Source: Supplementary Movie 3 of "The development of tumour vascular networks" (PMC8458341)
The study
The authors use in vitro Matrigel assays, live imaging and automated graph analysis (vertices, edges, lengths, thickness) to compare how human endothelial cells (angiogenesis) and human breast and pancreatic cancer cells (vasculogenic mimicry, in which cancer cells themselves line channels) arrange themselves over time.

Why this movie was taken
It is the pancreatic cancer example; the other two movies show endothelial and breast cancer cells. The cells are, from the text, BxPC-3, with no drug treatment described. About 35,000 cells were seeded per well on 10 µl Matrigel in an angiogenesis µ-slide. There is one greyscale panel, apparently transmitted light, with no fluorescent marker mentioned. Magnification is 10×; the movie description names an Olympus SV100, the methods a CellVoyager CV1000. The 96 frames are about 30 min apart; the printed clock (lower left) runs from 0 to 1 day 23 h 30 min. Scale bar 1000 µm (lower right).

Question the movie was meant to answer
How does the arrangement of pancreatic cancer cells on Matrigel change over two days, and what are the number, length, thickness and stability of any connections between them?

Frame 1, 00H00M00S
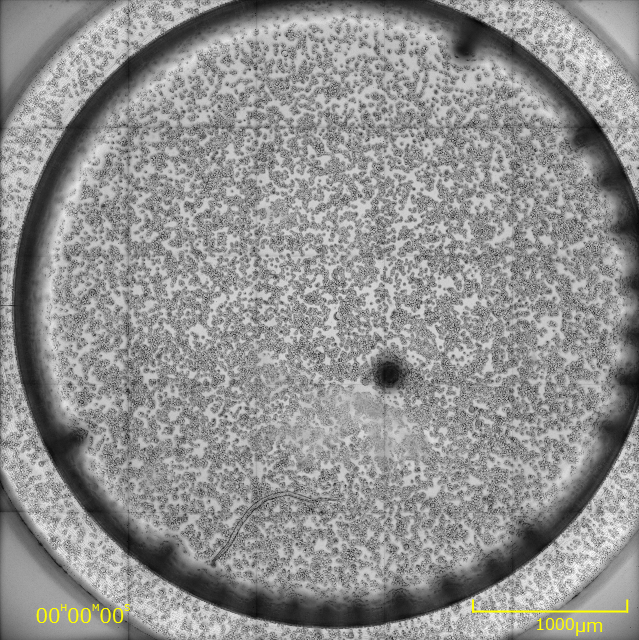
BxPC-3 cells, an epithelial line from a human pancreatic adenocarcinoma, lie on Matrigel, a soft basement-membrane extract rich in laminin and collagen IV. From other work, cells on this matrix attach through integrins, spread, and pull with actomyosin, while cadherins hold neighbours together. Network-like patterns are not special to endothelium: endothelial, fibroblast and epithelial carcinoma cells can all open cell-free holes on Matrigel by contracting the layer, whereas sparse seeding leaves isolated clusters and dense seeding an intact sheet (PMC6834294). BxPC-3 cells also form structures scored as vasculogenic mimicry (PMC12420356). The experiment asks which pattern appears here, and whether any connections are long, thin and lasting. Transmitted light cannot by itself show whether a cord has a lumen.

At time zero the cells have settled but not organised. They are rounded, without visible protrusions, and spread over nearly the whole well as single cells and small, irregular clumps with narrow patches of bare gel between them. The short chains in the close-up probably reflect chance contact at high seeding density (nominally up to about 2,800 cells per mm² in this roughly 4 mm well, less in practice because many cells landed on the surrounding rim), perhaps with some incompletely separated cells, rather than true edges of a network. Neighbours are already close enough to touch, so adhesion could begin without long-range migration.

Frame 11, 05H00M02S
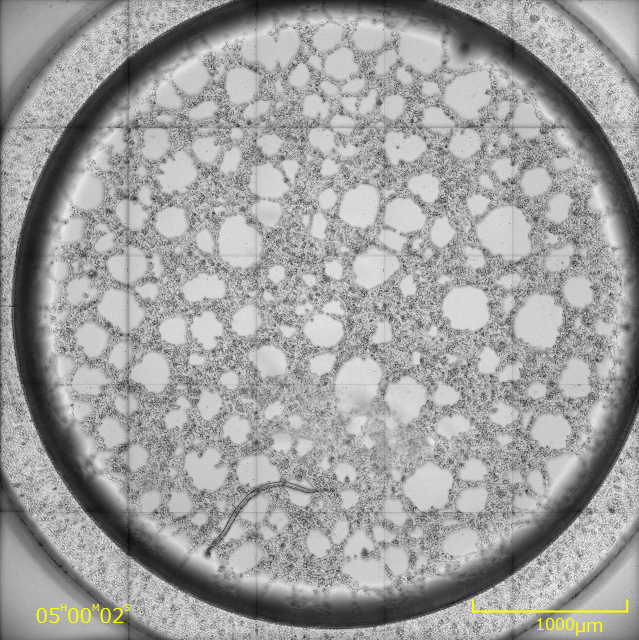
The BxPC-3 cells have joined into a cohesive, perforated sheet, so they are neither separate clusters nor a network of fine cords. Within about 2.5 h, scattered cells and clumps link up, narrow irregular gaps close, and other gaps become rounded clearings. Over the following hours the pattern coarsens: larger clearings keep widening, some to roughly 350 µm, and some neighbours appear to merge, while many small gaps disappear.

The smooth, curved margins suggest tension. Probably cadherin contacts couple the cells' actomyosin, so the layer pulls in its loose edges and draws tissue away from the gaps, much like a film dewetting a surface. Cells on the surrounding rim, probably bare plastic, form no such clearings, consistent with soft Matrigel yielding or being gripped less firmly.

Most tissue between clearings is many cells wide. The thinner bridges look like strips left between expanding gaps; I see no elongated cells reaching across gel to build them.

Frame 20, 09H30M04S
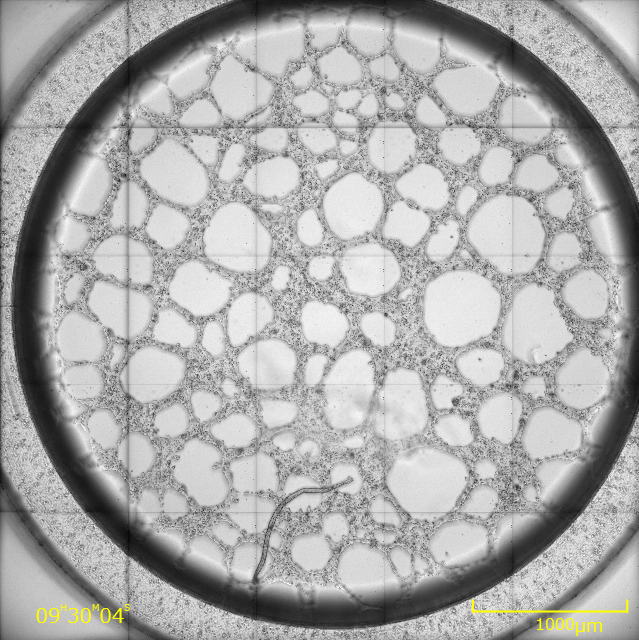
The BxPC-3 sheet is turning into a coarse, foam-like mesh, mostly by retracting around existing clearings. One large clearing widens from about 300 to 500 µm, fairly steadily, so each margin retreats at roughly 20 µm/h. Most smaller gaps grow too, although some of the narrowest close, and ragged margins become smooth.

The cells cover less gel without obvious loss or detachment, so they are probably packing more tightly or piling up, though this view cannot measure thickness. Dark borders along many clearings suggest thickened or aligned edge cells, perhaps with shared actomyosin tension. The moving tissue also carries material with it: a double-edged ridge, present since time zero and probably a fibre or a fold of gel, swings its lower end by roughly 350 µm, mostly between 6.5 and 8 h. In other carcinoma cells on Matrigel, local matrix moves with the cells as holes enlarge, and the holes may be tears in a cell-matrix composite (PMC6834294). Either that or cells sliding over intact gel could open these clearings.

Where clearings crowd together, the tissue thins into curved bridges a few cells wide, meeting at broader junctions; near the well edge, narrow strands still tether it outward. Most bridges hold, implying that cell-cell adhesion withstands the pull so far. This supports connections forming by subtraction from a sheet rather than by cells extending toward each other, and broad multicellular areas remain centrally.

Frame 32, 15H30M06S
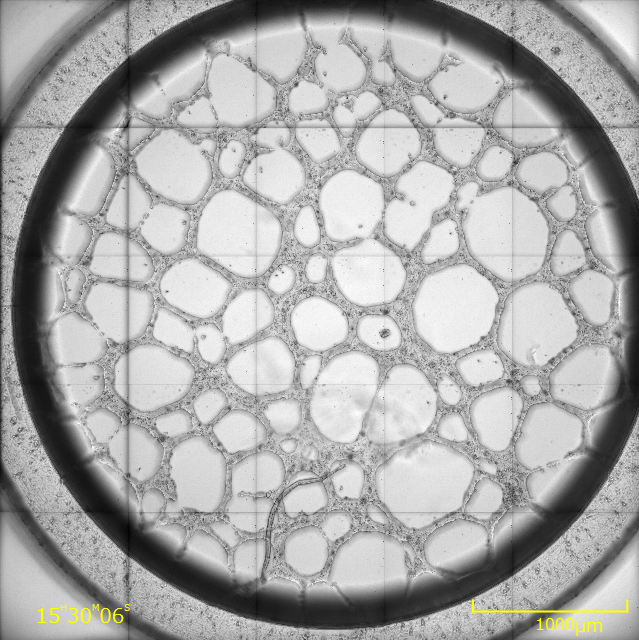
The BxPC-3 mesh is approaching a mechanical balance: its margins still retract, but more slowly. One clearing widens from about 440 to 540 µm, mostly by 12.5 h; the large clearing followed earlier grows only from about 490 to 545 µm, or roughly 4-5 µm/h per margin, compared with 20 before. Probably pull from opposing clearings is nearly balanced, while compacted tissue and strained Matrigel resist further retraction.

Cells now form narrower, smooth-edged bands between clearings, and several slit-like gaps inside the tissue have closed. The thinnest bridges are the weak points. One, already beaded at 9.5 h, parts at one end by 11.5 h and at the other by about 13.5 h; its two clearings merge, and its remnants round into small clumps left on the gel. A few other strands become beaded or end in free stubs, and a band between two central clearings has necked to a thread about 45 µm long by 14.5 h without breaking. This suggests that tension overcomes cell-cell adhesion where few cells share the load.

Thicker bridges and junctions persist, so the mesh is coarsening by losing its thinnest links, with no clear replacement by outgrowth. A rounded cluster also appears within one clearing at 11 h. A dark clump of similar size bulged from the nearby margin until 10.5 h and is then gone, so the cluster has probably detached from that margin.

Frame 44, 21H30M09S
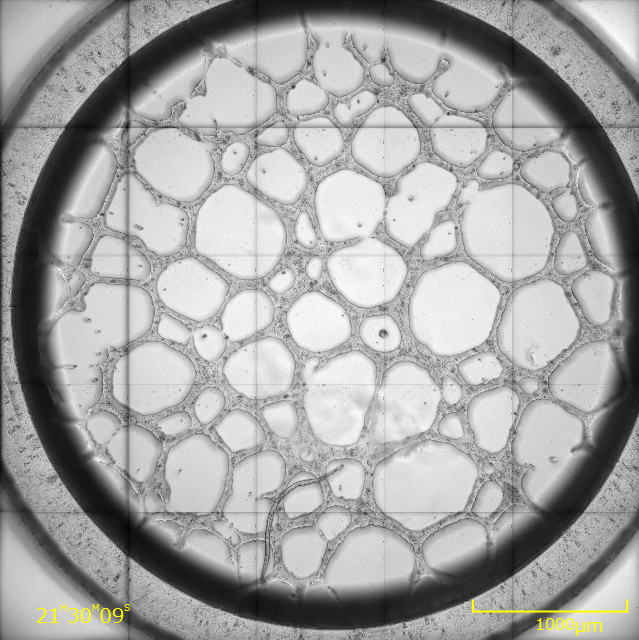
The BxPC-3 mesh keeps coarsening, now more by losing weak links than by fast retraction. The most central of the large clearings widens only from about 550 to 585 µm in 6 h, roughly 3 µm/h per margin, so most thick bands and junctions hold their positions.

Several thin, beaded strands give way, mainly toward the well edge, and neighbouring clearings merge. Two strands in separate parts of the periphery part by about 17.5 h, and a neck beside one of them follows at about 20.5 to 21.5 h, opening the largest merged area. Most broken ends pull back into blunt knobs and leave small clumps that stay almost in place on the gel, which supports the idea that the strands were under tension. Peripheral links may fail first because they are thin and pulled between a contracting mesh and a fixed border. The necked thread between two central clearings, in contrast, still holds.

Most gaps below about 250 µm shrink or close while the largest grow, probably because a tense, strongly curved margin closes inward more readily. Cells thus seem to move into the thicker bands. I see no new bridge spanning a clearing, so the surviving connections are short, broad and multicellular.

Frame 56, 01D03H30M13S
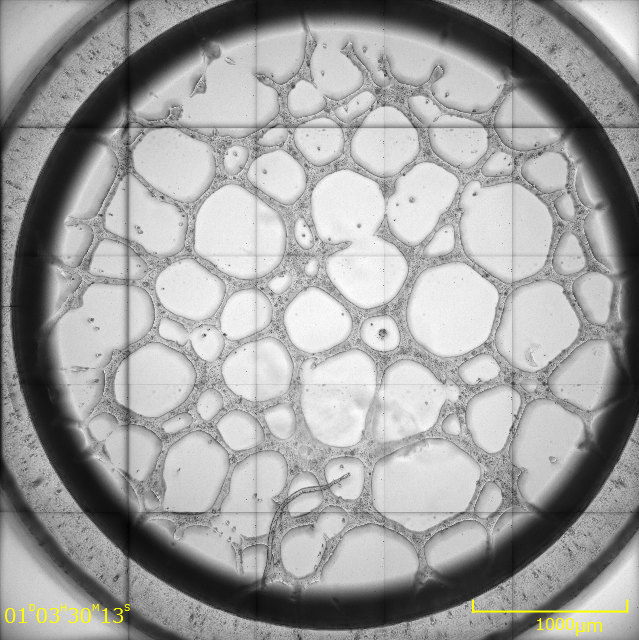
The BxPC-3 mesh is close to mechanical balance in its thick bands but still fails at its thinnest links, now including one in the centre. The most central of the large clearings stays near 590 µm. Nearby, the band between two clearings, already necked to a fine thread, parts at about 22.5 to 23 h and joins them into one opening nearly 900 µm long. Its ends do not spring apart: they separate from roughly 60 µm at 23 h to about 150 µm at 27.5 h, near 20 µm/h, becoming a tapered stub and a pointed cusp. The last thread therefore probably carried little stored tension, and the parent bands draw the stubs in slowly. Thinness seems to matter more than position, although peripheral strands also break, leaving knobs and clumps on the gel.

A small gap opens into a large neighbouring clearing, while several other small gaps shrink. Next to the central opening, the strand to a third clearing persists only as a beaded chain of cells. Probably sustained actomyosin pull concentrates stress where few cell-cell contacts share the load, whereas wide bands spread it. I see no broken link rebuilt, so the number of connections is falling while the robust, multicellular ones persist.

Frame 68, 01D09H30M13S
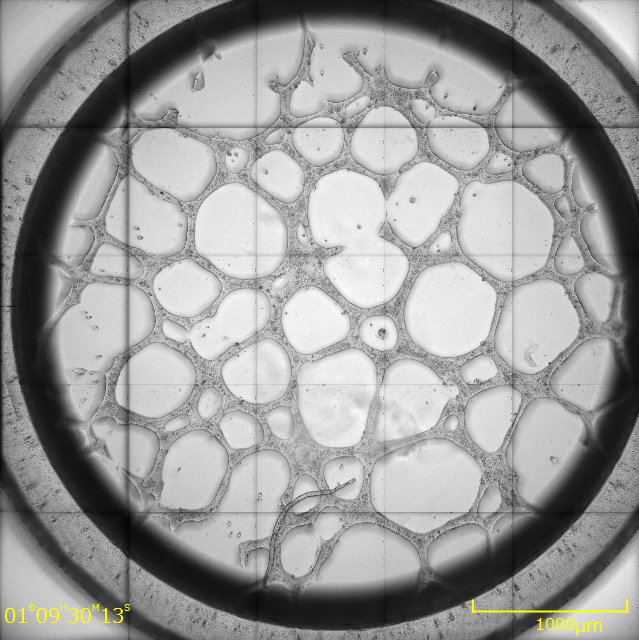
The BxPC-3 mesh retracts very slowly but still loses weak links, one rupture at a time. The most central of the large clearings stays near 590 to 600 µm, so the thick bands around it probably carry a balanced load, while two other large clearings still widen by 1 to 3 µm/h per margin. Away from the centre, the thin septum between a small and a medium clearing holds until 31.5 h and is gone by 32 h, leaving a small remnant on the gel. Within another hour or so, the joined opening, roughly 680 µm long, has a smooth, waisted outline. That speed suggests stored tension pulls the broken ends into the neighbouring bands, rather than cells crawling away.

In the centre, the beaded strand beside the merged opening comes apart differently. From about 28 h only a bead or sliver of cells is left in a gap of roughly 100 µm between two opposing cusps, yet the cusps do not recoil. Either a process too fine to see or their grip on the gel probably still holds them.

Near the well edge, another septum gives way and leaves a short stub. The stub from the earlier central break shortens into a blunt cusp, as its cells are probably drawn into the main band. Several small gaps between thick bands keep shrinking, and one seals. Again I see no new bridge, so the mesh moves toward fewer connections by both rupture and closure.

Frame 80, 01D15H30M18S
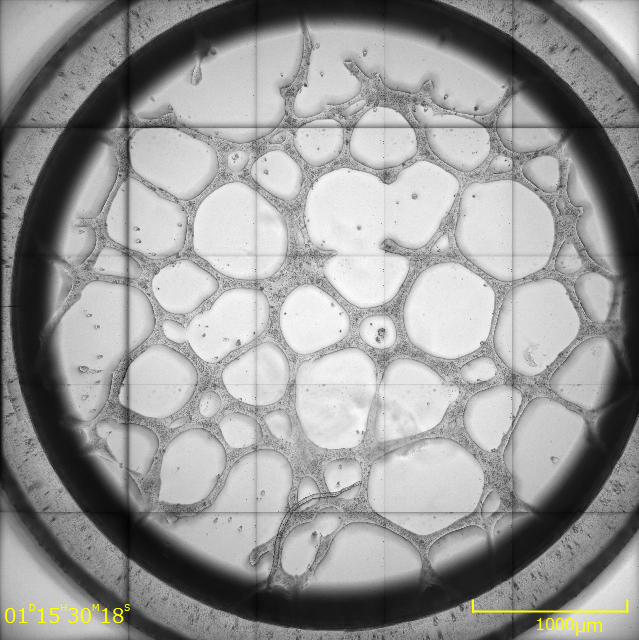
The BxPC-3 mesh is near balance in most places, yet another central link lets go, so balance in the thick bands does not protect the weak ones. The two cusps beside the merged central opening had faced each other across about 100 µm with no continuous strand of cells visible between them, and the lower one draws out to a fine point by 36 h. Between 36.5 and 37 h they spring back, doubling their separation to about 205 µm, then reach 255 µm at 37.5 h and 345 µm at 39.5 h. Fast recoil followed by slowing retraction suggests that stored tension is released first, after which the stubs shorten into their parent bands. What held them is not visible; a thread thinner than a cell, or adhesion to strained gel, would both fit. The upper end becomes a blunt cusp and the lower a dense knob, probably piled-up cells. Three former clearings now form one opening about 1 mm across.

The neighbouring large clearing stays near 600 µm, while another, nearer the well edge, still widens slowly. Small gaps in the central tissue shrink or seal, the waisted opening rounds out, and free stubs near the well edge shorten. Again no bridge forms, so the loss of connections still looks one-way.

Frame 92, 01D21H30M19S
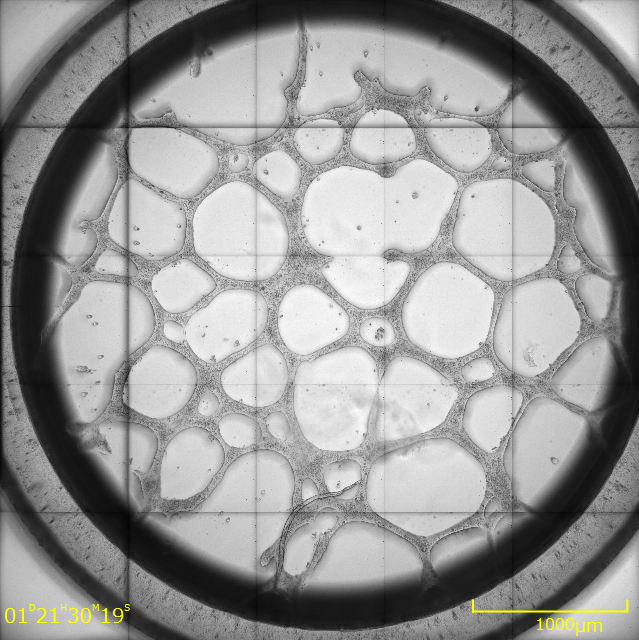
The thick BxPC-3 bands now hold their positions, and most remaining motion is the tissue smoothing out earlier breaks. The most central of the large clearings stays near 600 µm. In the merged central opening, the upper cusp flattens and the lower knob shortens, widening their separation gradually from about 345 to 455 µm. The rate falls from roughly 25 to 15 µm/h. After the fast recoil, this slowing pace fits cells being drawn into the parent bands by tension along the curved margin.

The free stub near the well edge likewise shortens into a blunt knob, while the slit behind it seals. A small gap beside the central opening also disappears, so inward closure continues alongside retraction. Elsewhere at the periphery, a thin link parts between 41 and 42.5 h, leaving a ragged stub.

One slender septum between two large clearings below the centre survives. Thinness therefore raises the risk of failure but does not decide its timing; local adhesion and the balance of pull probably matter too. I see no new bridge.

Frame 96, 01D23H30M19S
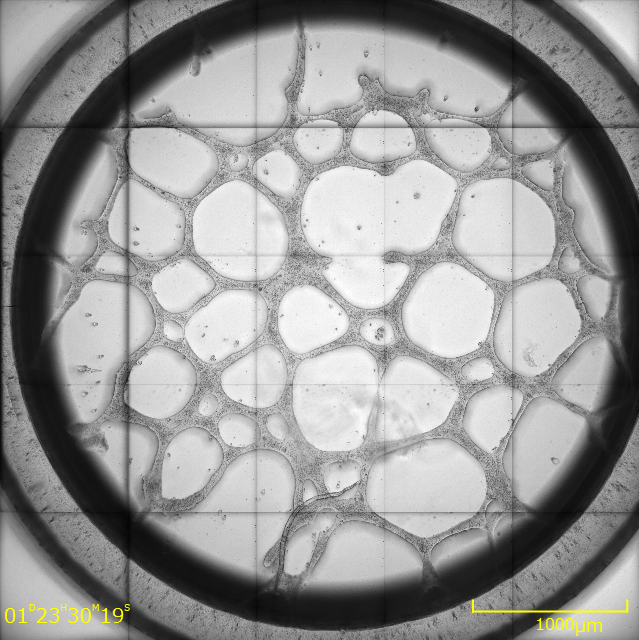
The BxPC-3 mesh ends the movie changing only slowly. The most central of the large clearings stays near 600 µm, but the broken ends have not come to rest: in the merged opening the cusp and knob draw apart from about 455 to 475 µm, still roughly 10 µm/h. The same slow shortening rounds the stub near the upper well edge and the hooked stub beside the ridge, and smooths the tissue margin at the lower-left periphery. The cells there are probably shortening loose margins under actomyosin tension. A few small gaps shrink slightly.

I see no new rupture or bridge, and the slender septum below the centre survives, so the remaining links mostly carry their load. Over two days, the cells carved a coarse, slowly changing mesh from a sheet. Its connections are fewer but mostly multicellular, typically some 50-150 µm wide and a few hundred long. The double-edged ridge near the lower well edge was there before the sheet formed, so it is probably a fibre or a fold of gel rather than a cell-built tube. Neither it nor the mesh establishes lumens or vasculogenic mimicry.

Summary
BxPC-3 cells pattern the gel by subtraction: a cohesive layer forms, retracts from gaps, then loses its weakest links. At 0 h the cells are rounded and scattered. By 5 h they form a perforated sheet, and by 9.5 h a foam-like mesh whose large clearings widen at roughly 20 µm/h per margin. Probably cadherin-coupled actomyosin pulls tissue into thicker bands while integrins resist through the soft matrix; the movie labels none of these molecules. In other carcinoma cells on Matrigel, contractility similarly opens holes, the matrix moves with the cells, and long narrow clusters break and retract (PMC6834294).

Retraction falls to about 4-5 µm/h per margin by 15.5 h and to a few µm/h or less in thick bands by 33.5 h, as opposing pulls probably balance. Meanwhile, thin bridges keep failing, mostly at the periphery by 21.5 h, then also nearer the centre (22.5-23, about 28 and 31.5-32 h, with a sudden recoil at 36.5-37 h). Small gaps shrink or seal. Stubs shorten into their parent bands, and by 47.5 h a coarse mesh remains. I saw no broken link rebuilt.

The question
Partly. The 0, 5, 9.5, 27.5 and 47.5 h frames clearly show scattered cells becoming a perforated sheet, then a coarsening mesh. Away from the well edge, clearings fall from roughly 95 at 9.5 h to about 45 at the end while bare gel rises from about 37 to 52%, so connections also become fewer. Survivors are mostly 50-150 µm wide and a few hundred long. Thick bands are stable for many hours; thin bridges usually break, though one slender septum below the centre lasts to the end. These are rough estimates, not the authors' graph analysis. The breast cancer movie differs: those cells keep long, straight cords and later put spikes onto the gel, neither of which I saw here. Transmitted light shows neither lumens nor flow, so the mesh is not proof of vasculogenic mimicry, and one well gives no measure of variability.

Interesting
1. Large clearings grow while small gaps shrink, but the dividing size is not fixed. From 5 to 9.5 h most gaps of 150-200 µm grow; from 15.5 to 27.5 h about three quarters of those below 250 µm shrink or close. This could reflect competition between margin tension along a tight curve and a tissue pull that weakens with time. The pattern is fairly clear, the mechanism is not. Test: make holes of set sizes at early and late times, with and without blebbistatin.

2. Links fail in different ways. One septum vanishes within half an hour; a central thread lasts about 8 h and then parts without visible recoil; and two central cusps with no visible strand between them hold for about 8 h, then double their 100 µm separation in half an hour and keep drawing apart ever more slowly. This suggests variable stored tension followed by viscous or active shortening, and a hidden thread or gel anchorage in the last case. The movements are clear, their cause is not; local cell death could also weaken a link. Test: laser-cut bridges, measure recoil, image membranes at high magnification, block E-cadherin and use a death reporter.

3. The double-edged ridge already exists at 0 h, so the mesh did not build it. Its lower end swings by roughly 350 µm between 5 and 9.5 h, mostly from 6.5 to 8 h and much faster than margins retreat. This suggests that cells drag, then release, the gel or an embedded fibre. The movement is clear, its identity uncertain. Test: track beads in the Matrigel, with and without cells, and section the ridge.

